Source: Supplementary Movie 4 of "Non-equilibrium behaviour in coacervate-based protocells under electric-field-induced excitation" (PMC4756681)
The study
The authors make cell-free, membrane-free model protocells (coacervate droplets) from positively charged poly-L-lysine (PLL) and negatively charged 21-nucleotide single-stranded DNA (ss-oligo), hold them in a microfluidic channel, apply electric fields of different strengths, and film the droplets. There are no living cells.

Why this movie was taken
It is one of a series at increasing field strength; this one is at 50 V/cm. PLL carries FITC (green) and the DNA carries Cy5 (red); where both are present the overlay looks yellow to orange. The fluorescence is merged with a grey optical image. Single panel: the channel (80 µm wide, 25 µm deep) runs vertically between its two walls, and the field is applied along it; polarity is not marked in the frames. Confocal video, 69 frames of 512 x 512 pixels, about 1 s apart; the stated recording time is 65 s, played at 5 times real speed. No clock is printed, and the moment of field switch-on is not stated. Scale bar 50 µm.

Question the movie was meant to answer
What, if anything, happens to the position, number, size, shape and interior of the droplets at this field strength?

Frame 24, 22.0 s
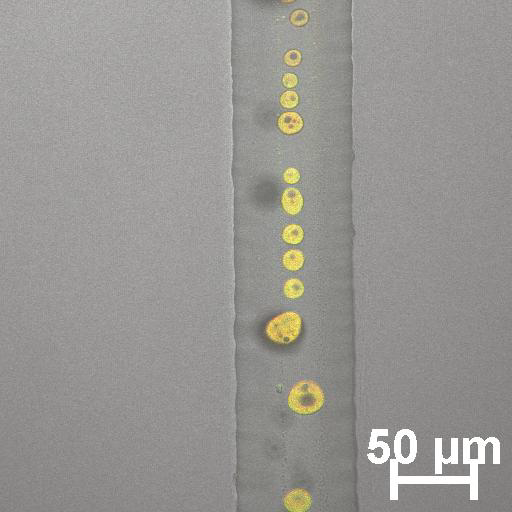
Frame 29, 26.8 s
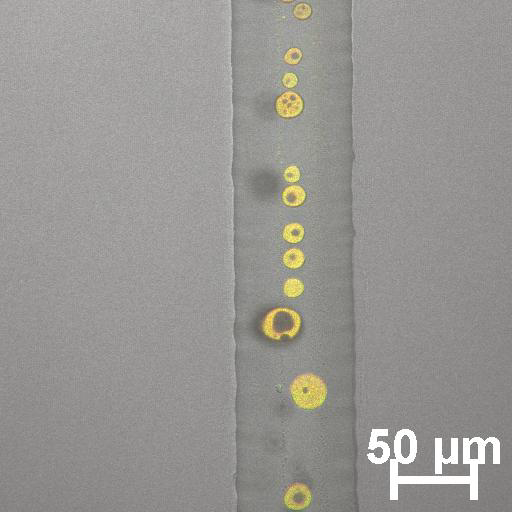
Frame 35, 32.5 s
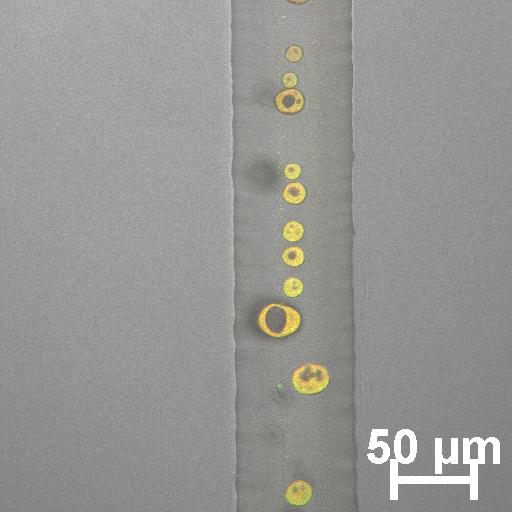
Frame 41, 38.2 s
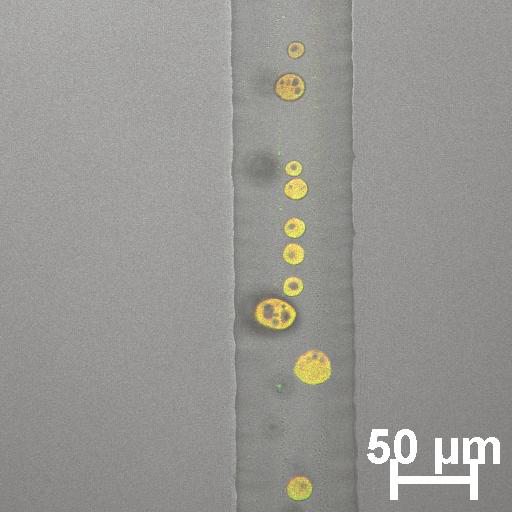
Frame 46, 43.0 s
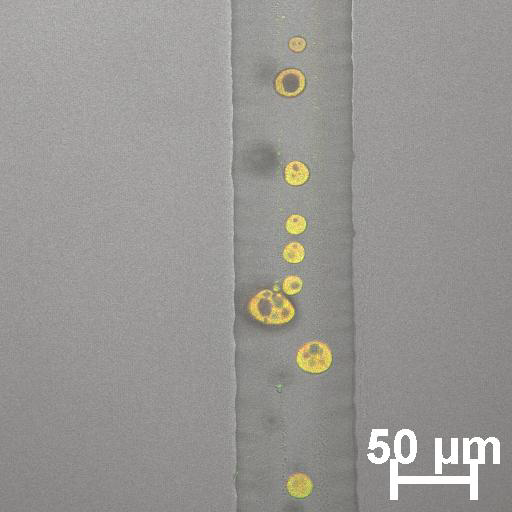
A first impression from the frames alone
New vacuoles repeatedly open in the leading, DNA-rich part of the largest droplet. After emptying, the first cavities lie in the leading part of the droplet at 18.2, 27.7, 31.5 and 38.2 s, and the main cavity lies there at 54.5 s. Uniform disruption of ion pairing or uniform heating would give cavities anywhere. A polar site suggests that the liquid is least stable where PLL has been depleted relative to DNA, or that water and small ions enter through that face, or that internal flow carries new cavities there. It links polymer polarisation to the place of phase separation.

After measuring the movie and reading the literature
Water pockets open nearer one electrode-facing side
In one movie of membrane-free polylysine and DNA droplets at 50 V/cm, 50 of 64 new water-filled cavities were first seen in the half facing the negative electrode, although the paper calls their positions random; the bias was not robust in the other movies, and neither its cause nor its reversal with polarity could be tested.

What could not be tested comes first. No movie reverses polarity or images depth, so cause and true birthplace of the cavities stay open, and repeats in the other movies are weak.

When a field is applied along the channel, droplets of polylysine (PLL) and short DNA repeatedly fill with watery cavities, empty and refill. The first reader noticed that in one large droplet new cavities lie in the leading, redder half. I asked whether that holds across droplets and what it means.

In the named droplet upper cavities are present at all five cited times, but only two look clearly new. Two sets may be survivors of an incomplete emptying and one is a continuing cavity. Elsewhere one first cavity is central and one at the bottom. The clean example is frames 40-41: a uniform droplet, then three small cavities at the top.

Across that movie the bias is firmer. Of 64 new cavities lasting at least two frames, 50 lay in the upper half, in 18 of 20 tracks; across the channel they split 33 to 31. It survives removing the large droplet, and taking only slow or previously empty droplets; it is weaker in large droplets (14/21) and absent beside existing vacuoles (2/6). Artificial cavities were found no better at the top. The paper marks the top as the negative electrode and calls the sites random.

At 40 V/cm 21/36 are up, not significant; at 70 V/cm 15/24, same sign but failing stricter checks; at 30 V/cm 4/9. The movies appear to follow the same droplets.

The composition reading is less secure. The colour tilt is field-dependent, but it is about 5% less green at the top with no gain in red: perhaps PLL loss, perhaps dimmer FITC. It does not predict cavity side from event to event, and without a field the paper finds vacuoles mainly on the PLL-rich side. I prefer a shared cause: the cathode-facing side admits small anions, as calcein suggests, and raised ion content draws in water. That is inference. Flow into the imaged slice is the main rival; in-slice drift runs toward the centre, arguing against upward transport in this plane only.

The nearest paper opened is the source itself; what is left as new is the measured bias at 50 V/cm. Searches found no map of cavity site under a field. A 2018 Soft Matter paper on circulation and vacuolization (cited) was not read and could contain this. Volumetric imaging with polarity reversal would decide.

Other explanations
1. Internal flow carries small cavities to the top, or in from other depths (about 22%). For: one optical slice at 1 s intervals; circulation is plausible in a field. Against: in the slice, small cavities drift down from the upper part (+0.11 R/frame, n = 76), hardly move in the middle (+0.02), and the few low ones move up (-0.12, n = 8), i.e. toward the centre; some of that is regression or growth. Flow out of the slice is not excluded.

2. Locally unstable DNA-rich liquid, the reader's reading (about 12%). For: colour tilt and cavities share the axis. Against: no event-level correlation, red does not rise, field-free case is on the opposite side. FITC is pH-sensitive (established knowledge), so less green need not mean less PLL.

3. Survivors of incomplete emptying (about 6% as whole cause, but likely in 2 of the 5 cited cases). For: frames 19/20 and 33/34. Against: 29/35 up when two previous frames were empty; frames 40-41.

4. Imaging, segmentation or slice geometry in sedimented moving droplets (about 6%). For: a static slice through hemispherical droplets (Fig. 1 caption). Against: synthetic controls, no transverse bias at 50 V/cm, slow droplets keep it.

5. Chance, with random sites as the paper says (about 4% at 50 V/cm). For: weak repeats, non-independent tracks, transverse offsets of similar size at 40 and 70 V/cm. Against: p = 4e-5 by track.

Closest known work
NEAREST OPENED: PMC4756681 (source): same cavities, osmotic mechanism, one-ended calcein uptake; says sites are random. Left as new: the measured axial bias of cavity site in one 50 V/cm movie (50 of 64).

PMC9372540 (passages read): coacervate droplets moved and chained by electric fields; those passages do not map vacuole position. Its reference list names Yin et al., Soft Matter 2018, 14:6514, 'Electric field-induced circulation and vacuolization regulate enzyme reactions in coacervate-based protocells', the closest by title. It was not returned by search and not read; it may contain this.

PMC10275875 (passages read): vacuoles in DNA nanostar droplets cut by enzymes; same cycles of growth and popping and an osmotic model; no field and no axial site in the passages read.

PMC10402192 (title and opening only): ion gradients affect condensate transport; not about cavity sites.

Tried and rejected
First segmentation gave false rim cavities; replaced by a tighter mask with plane-fit background. Unfiltered 30 V/cm data gave an apparent opposite bias (67% down, 85% left); after excluding a track with pre-field detections and requiring persistence only 9 events remained, 4 up. Sequential channel scanning as the main cause of the colour tilt: not supported, slow droplets keep it, though a small rim contribution remains. Colour vector predicting cavity side: no correlation in any of three movies. Droplet travel as the cause: not supported (slow droplets 15/17 up). The big droplet dominating the result: rejected (42/54 up without it).

